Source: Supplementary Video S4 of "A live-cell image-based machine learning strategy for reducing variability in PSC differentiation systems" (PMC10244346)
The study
The authors differentiate human pluripotent stem cells into cardiomyocytes in culture plates by activating Wnt signalling with CHIR99021 and later inhibiting it with IWR1, follow the cells by live bright-field imaging and machine learning, and test small molecules added during the CHIR step.

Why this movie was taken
It appears to be one of a pair (S4 and S5) used to compare cardiomyocytes made with and without BI-1347, a CDK8 inhibitor given during the first 48 h. The caption does not say which condition this file shows. The cells are probably a human iPSC line (iPS-B1 was used for much of this part) at about day 12, but line and day are not stated for the movie. Single panel, unlabelled live cells, bright-field (transmitted light): no fluorescent marker, grey levels only. No clock is printed and the frame interval is not given. Scale bar 500 µm.

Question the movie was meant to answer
What contractile behaviour, if any, does this culture show, where in the field, and with what timing and regularity?

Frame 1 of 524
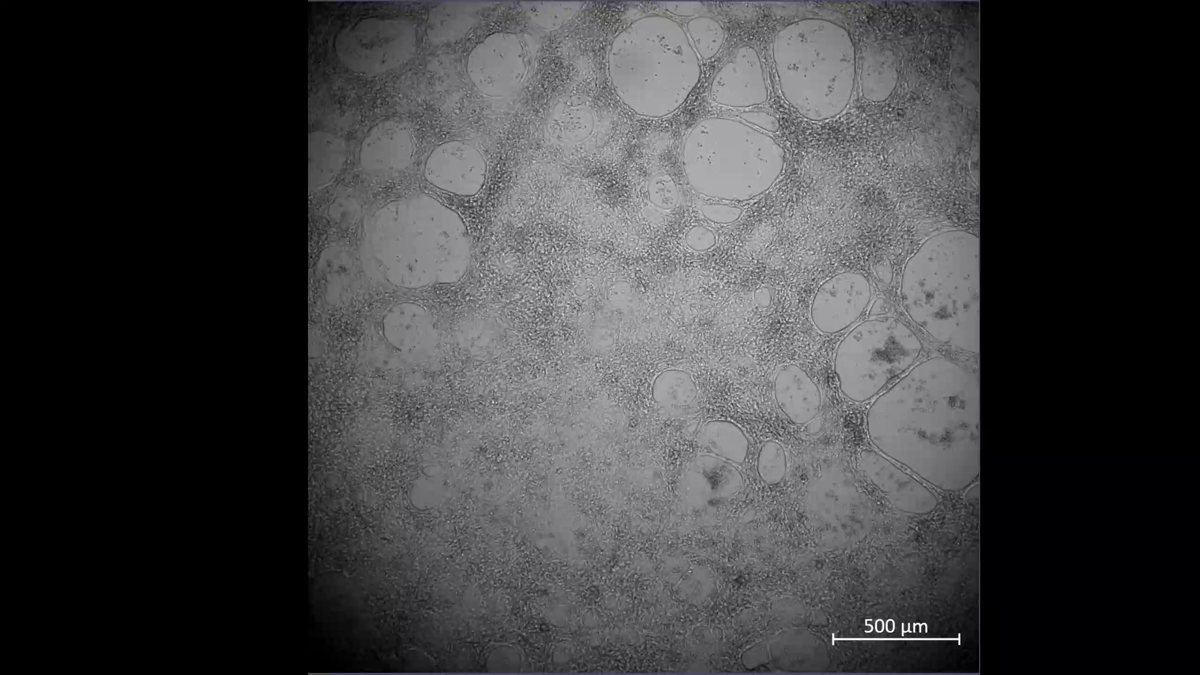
This culture is a dense, probably multilayered sheet that pluripotent stem cells have formed after being steered through mesoderm by Wnt activation and toward the cardiac fate by later Wnt inhibition. In such cultures, cardiomyocytes normally fire spontaneously. Each action potential lets calcium in, calcium release from the sarcoplasmic reticulum amplifies it, sarcomeres shorten, and gap junctions pass the excitation on, so coupled cells twitch together while non-cardiac neighbours are dragged passively. Without a label, tissue displacement is the only readout, and the movie asks whether it occurs, where, and how regularly. Which arm of the BI-1347 comparison this is remains unstated.

The cells now form a continuous, granular sheet, too crowded to resolve individually and thicker in the darker patches. Rounded, smooth-edged clearings up to roughly 400–500 µm across interrupt it, crowded along one margin and the top, with another group on the side opposite that margin. Thin cell strands bridge neighbours and dark clumps, probably dead cells, lie inside some. Their taut, curved rims suggest a sheet under tension that has pulled open, though fluid-filled cavities could look similar. These rims and strands should reveal any pull clearly. One still frame cannot show beating, and cell identity cannot be read from texture, so this serves as the reference position; whether it is relaxed or mid-contraction is unknown.

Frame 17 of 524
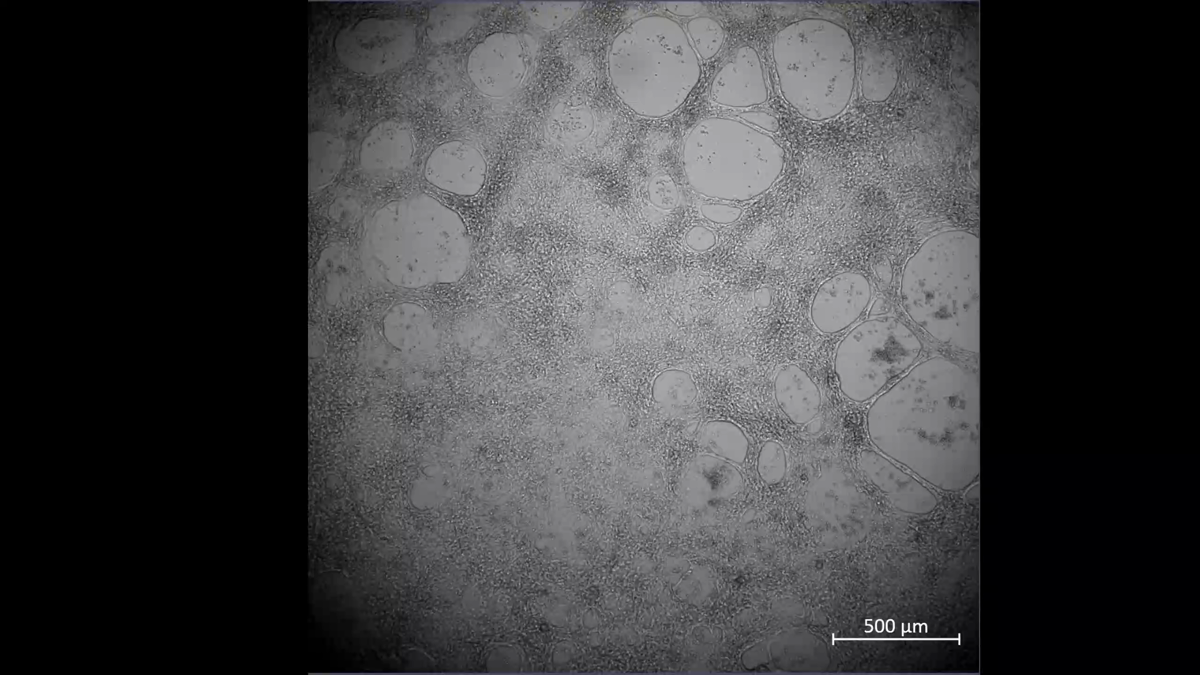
The sheet stays mechanically quiet over this stretch, with no contraction visible. The thin cell strands between clearings neither shorten nor bow, the taut rims keep their curvature, and the granular tissue around the clustered clearings holds its place. Any tiny differences are no larger than the flicker between frames.

This does not show that the culture lacks cardiomyocytes. Spontaneously beating stem-cell-derived cardiomyocytes commonly rest for about a second or more between twitches while pacemaker currents slowly bring the membrane back to threshold. If this plays at ordinary video rate, which is a guess, 16 frames would cover only about half a second, so the sheet is probably either in such a pause or not beating here at all. A weak twitch under thick or stiff tissue could also go unseen. The unchanged position does suggest that the first frame shows the resting shape, making it a fair baseline for any later pull.

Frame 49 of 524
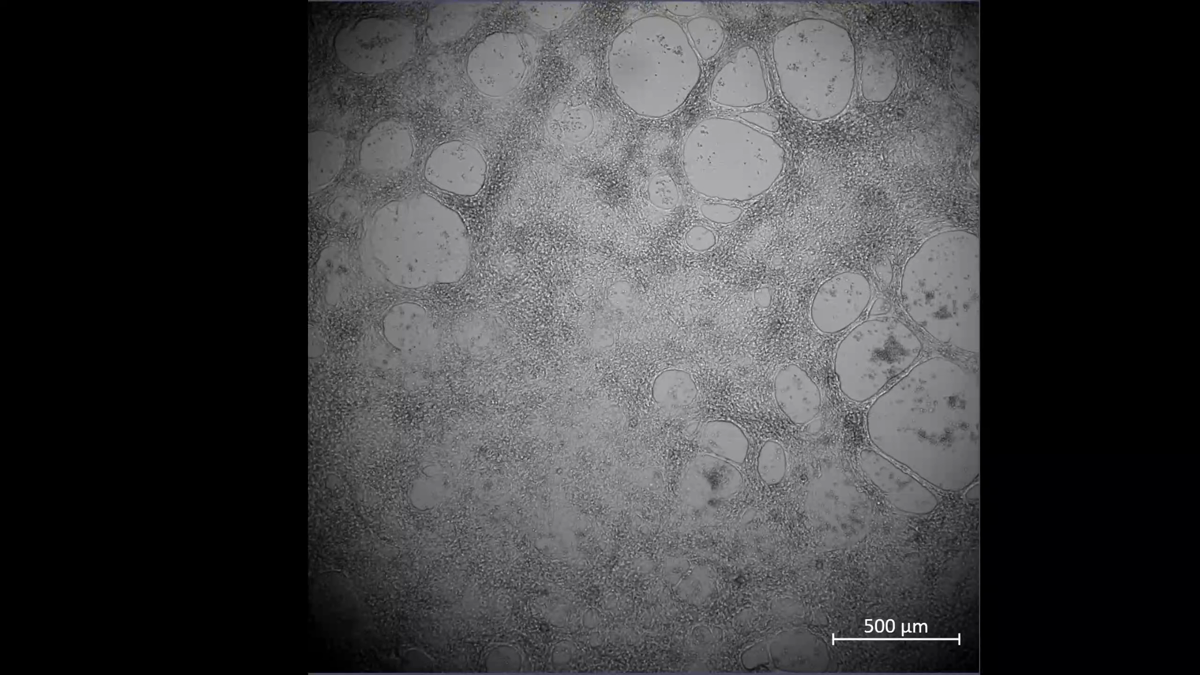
Cardiomyocytes in this sheet most likely fire and shorten once here, giving the first visible sign of beating. Tissue at the far edge, opposite the marginal cluster, moves first, by about 6 µm at frame 28. Within about two frames the tissue around the large upper clearing and the oval clearing in the marginal cluster is being drawn toward mid-sheet, and reaches 15–18 µm by frames 31–32. By frame 33 the upper clearing's outer rim has already started back, so that clearing is briefly wider. Debris lying inside the clearings stays put throughout, which argues against a jolt of the whole plate.

The same tissue then swings 5–10 µm past rest, toward the margin, at frames 37–38 and settles by about frame 42. An event of about 14 frames suits a calcium-driven twitch followed by relaxation as calcium is pumped back into stores, and is too brief for slow remodelling. The early start at the far edge suggests excitation entering from that side, although motion need not follow the electrical path in such sheets (PMC7511828). Recoil or later shortening nearer the margin could cause the second swing. The return to the same shape by frame 49 supports the first frame as the resting baseline; one twitch says nothing yet about rhythm.

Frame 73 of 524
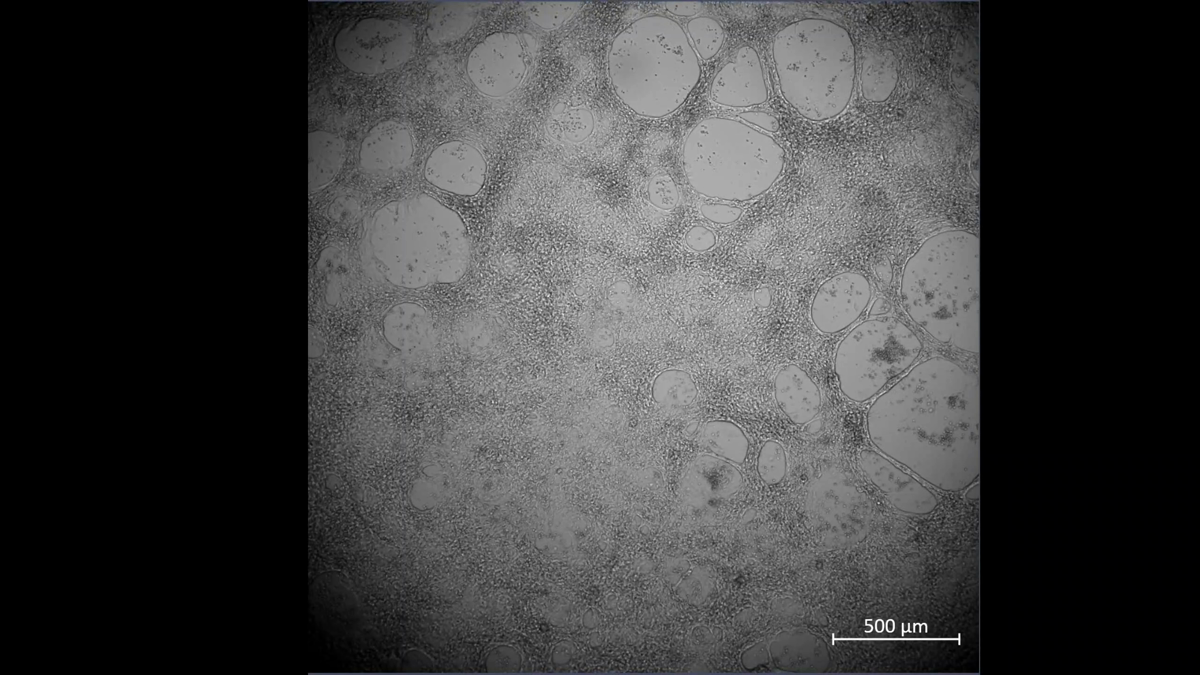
The sheet has gone back to rest and stays there, with no second twitch visible. The oval clearing and the large clearing above it, which moved around frame 33, hold their resting outlines. The strands on the opposite side neither shorten nor bow, and the tissue around the clearings at the other margin differs by no more than frame-to-frame flicker.

A pull as long as the first would probably have been caught, though a briefer or weaker one could have been missed. The gap after that twitch is therefore probably at least 40 frames, roughly 1.3–1.6 s if the movie plays at ordinary video rate, which is a guess. During this gap, the cardiomyocytes have probably cleared calcium from the cytosol and are drifting slowly back toward threshold. The rest is several times longer than the pull, which fits slow pacing, but one twitch cannot separate a regular slow rhythm from sporadic firing.

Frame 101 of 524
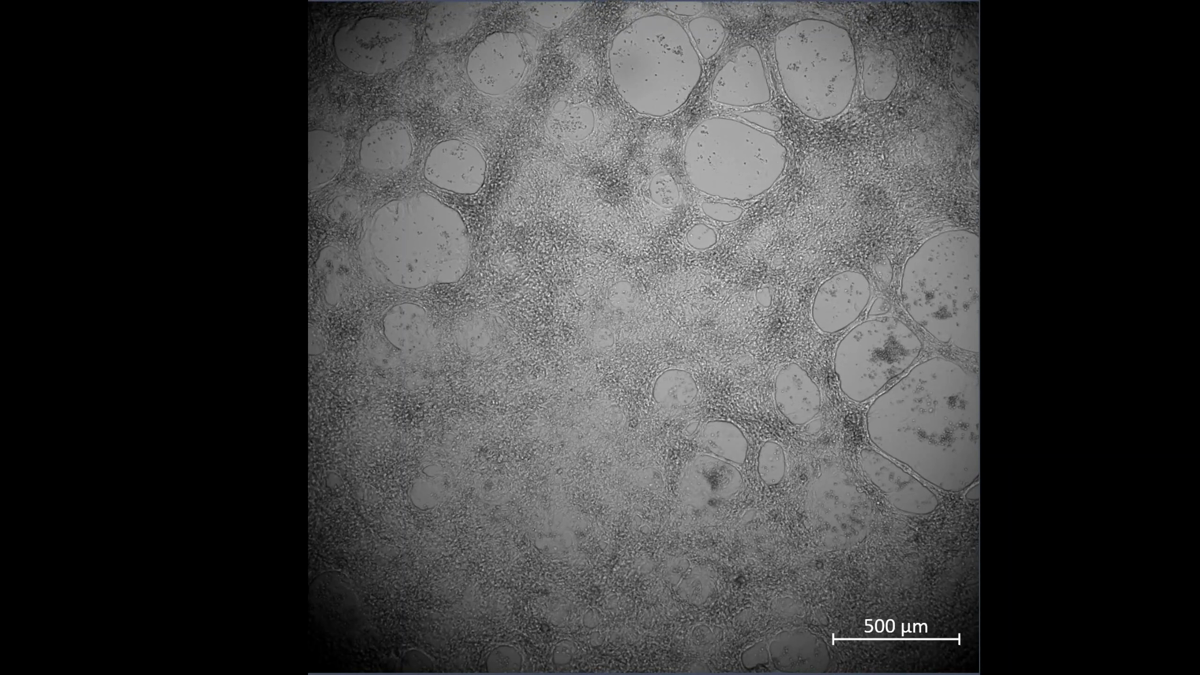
Cardiomyocytes in this sheet most likely fire and shorten a second time. The far edge, opposite the marginal cluster, again moves first, by about 5 µm at frame 92, while the rest of the sheet is still. The upper tissue follows at frame 94 and the oval clearing about one frame later; by frames 96–97 both regions are drawn roughly 15–19 µm toward mid-sheet, the direction seen around frame 33. Debris inside the clearings stays put, arguing against a plate jolt. The repeated order suggests that excitation reaches the far side first, though passive dragging could blur the sequence.

By frame 101 the upper clearings have swung back past rest by about 5–10 µm, and the oval clearing has just crossed it. Elastic recoil of the stretched sheet could do this as calcium is cleared and sarcomeres let go. Alternatively, excitation may reach another patch a little later, which then pulls the opposite way.

The twitches lie about 65 frames apart, or 2–2.6 s at a guessed ordinary video rate. That suits slow pacing, but one interval cannot show regularity.

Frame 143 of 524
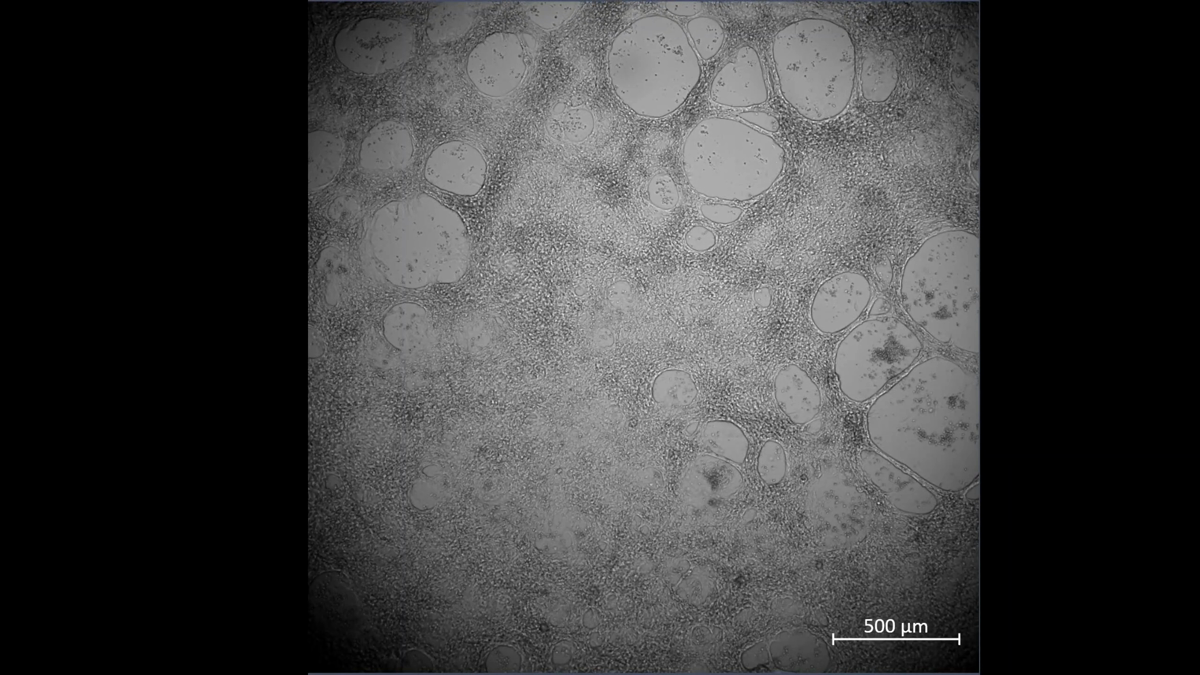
The cardiomyocytes finish relaxing from the second twitch, and the sheet then rests with no third contraction visible. At frame 101 the large upper clearing and its small neighbours were displaced about 5–10 µm past rest. The oval clearing makes the same swing slightly later, about 9 µm toward the margin at frame 103. All are back at their resting places by about frame 108 and hold them through frame 143. A full return within a few frames shows that the tissue behaves elastically: once sarcomeres let go, the stretched sheet settles without lasting deformation. The stagger suits patches that contract and relax slightly out of step, but recoil could end the same way.

The quiet now spans at least 35 frames, without even a small or local beat. The pacing cells are probably drifting slowly back toward threshold, as they seemed to after the first twitch. If the roughly 65-frame interval reflects a steady pacemaker, the next pull should come near frame 162; a clear miss would point to irregular firing.

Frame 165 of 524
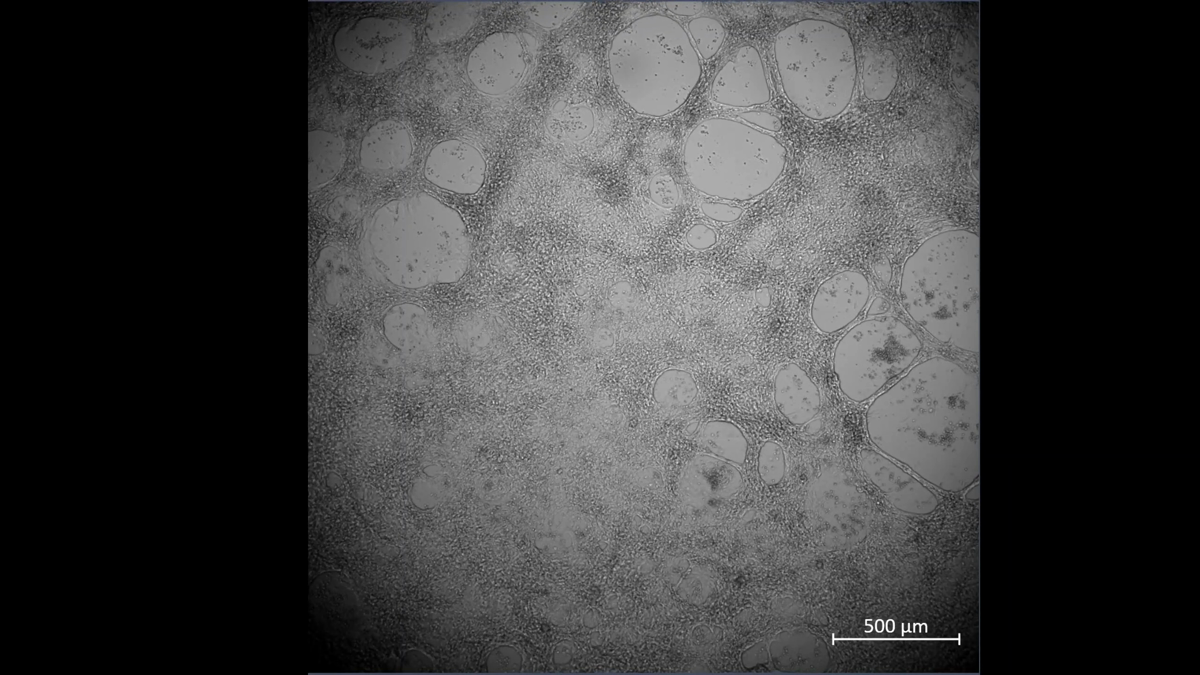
Cardiomyocytes in this sheet most likely contract a third time, when a steady pacemaker would predict. The far edge moves at frame 157, the upper tissue at about 158–159 and the oval clearing at 159. By frame 161 the oval clearing, the large upper clearing and its small neighbours are drawn roughly 13–19 µm in the same direction as before.

The three pulls peak near frames 32, 97 and 161, spaced by about 65 and 64 frames. Sporadic firing now looks less likely, and slow, regular pacing more likely, probably from one dominant group of cells exciting its coupled neighbours. The same start order in all three beats suggests that excitation enters from the far side.

By frame 165 the upper clearings again sit about 5 µm past rest, while the oval clearing is still slightly toward mid-sheet. Meanwhile the strip of tissue between mid-sheet and the margin, stretched by about 5 µm early in the pull, has become about 4 µm shorter than at rest. Passive tissue that is simply let go would not normally shorten past its resting length, so cells near the margin probably contract later, though recoil is not excluded.

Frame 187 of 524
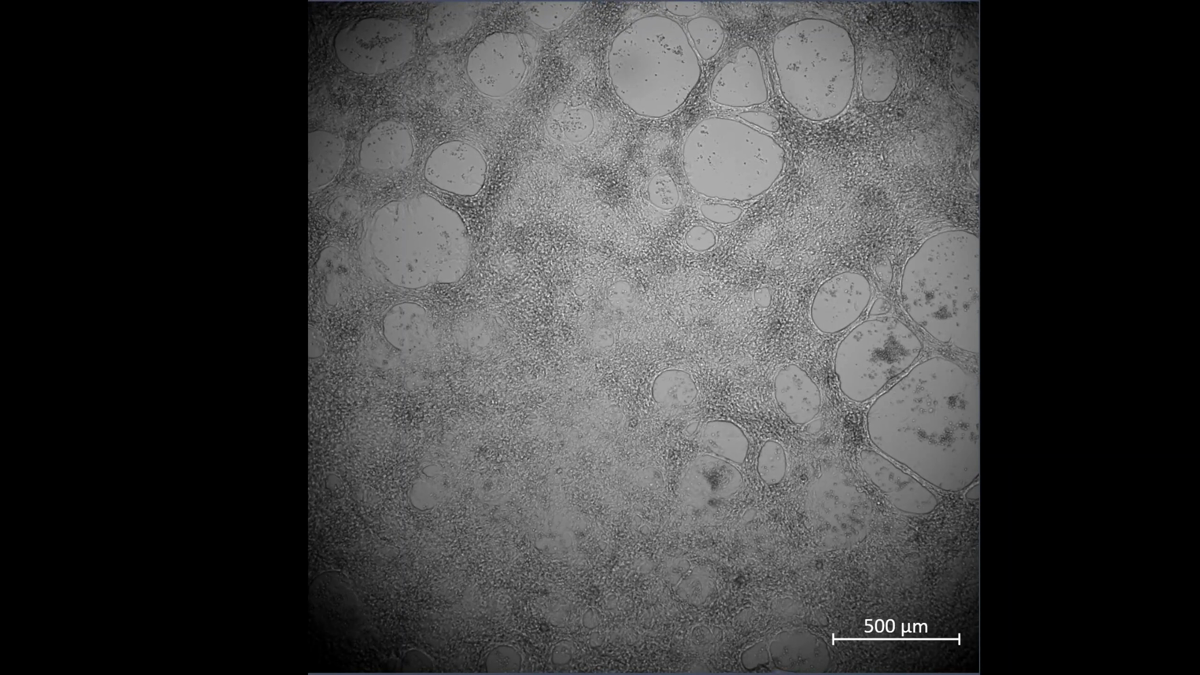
The cardiomyocytes finish relaxing from the third twitch, and the sheet returns to rest with no new pull visible. The oval clearing, still slightly toward mid-sheet at frame 165, swings about 9 µm past rest toward the margin at frame 167 before easing back. By frame 169 the large upper clearing and the small ones beneath it have lost their overshoot, and the oval clearing follows by about 171. All then hold their resting outlines through frame 187.

The whole mechanical event, from the first movement at frame 157 to rest by about 171, lasts roughly 14 frames, much like the first twitch. A similar duration suggests that calcium release and removal run a similar course from beat to beat. The marginal tissue makes the same two-way movement as the upper tissue but a frame or two later, which suits patches slightly out of step and is less easily explained as one sheet recoiling together.

The cells are now probably drifting back toward threshold; this quiet stretch fits the 64–65-frame spacing but cannot test it until about frame 226.

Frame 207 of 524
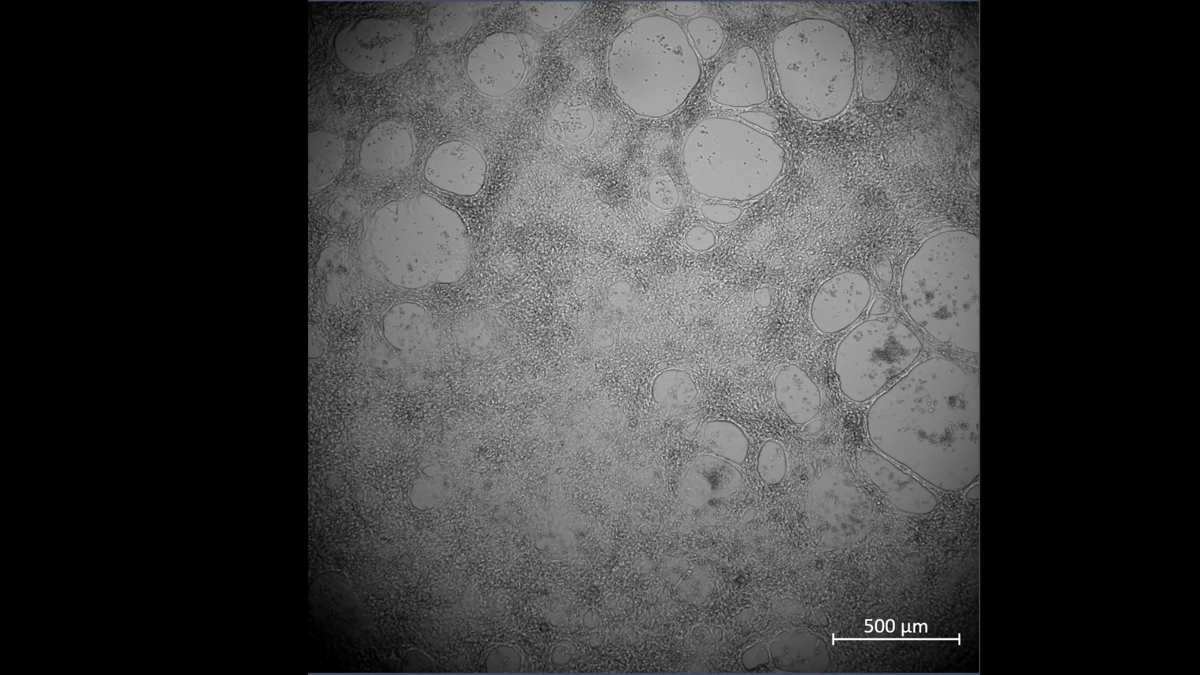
The sheet stays at rest, with no fourth twitch visible. The large upper clearing, the small ones beneath it and the oval clearing beside the marginal cluster all hold their resting outlines through frame 207, and the granular tissue between them differs by no more than frame-to-frame flicker.

The rest since the third twitch now spans about 38 frames, and no extra beat shows partway through the cycle. That is mild support for a single slow rhythm over irregular or competing pacemakers, although a weak or very brief twitch could have been missed. The pacing cells are probably still depolarising slowly toward threshold, with calcium low enough that sarcomeres generate little active tension. The tissue also shows no slow creep away from its resting shape, so its elastic baseline appears stable between beats. The test of regularity remains whether a twitch arrives near frame 225.

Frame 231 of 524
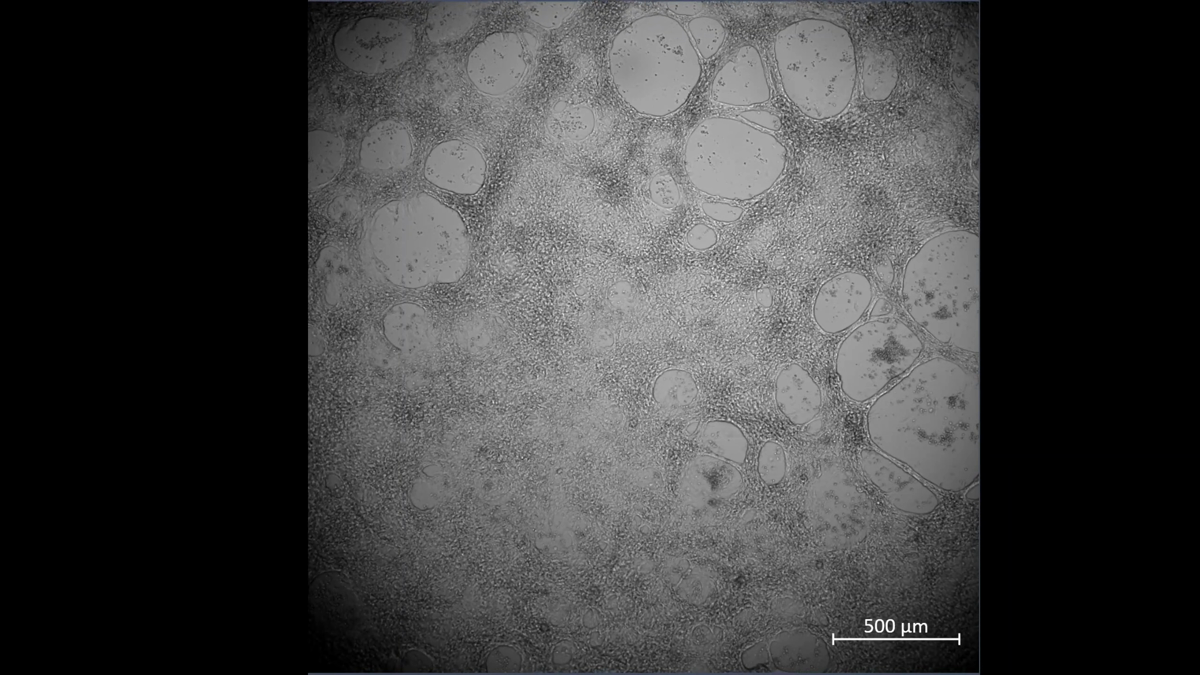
Cardiomyocytes in this sheet most likely contract a fourth time, at the predicted moment. The far edge moves first at frame 221, the upper tissue at 222 and the oval clearing by 224; the oval clearing reaches its peak, nearly 20 µm toward mid-sheet, at 226. The order matches the first three beats. Intervals of about 65, 64 and 64–65 frames now look like slow, regular pacing, probably from one dominant group of cells whose excitation enters this field from the far side.

By frame 231 the oval clearing, its adjoining neighbours and the upper clearings all lie about 5–10 µm past rest, toward the margin. At this scale, viscous drag should normally make passive tissue ease back to rest without overshooting. A second patch nearer the margin, shortening slightly later as excitation spreads through gap junctions, is therefore probably the better explanation. Another is that neighbouring cells attached to stiff plastic pull with unequal strength: such cultures show multiphasic motion even when action potentials are uniform (PMC9299844). The sheet has not yet settled.

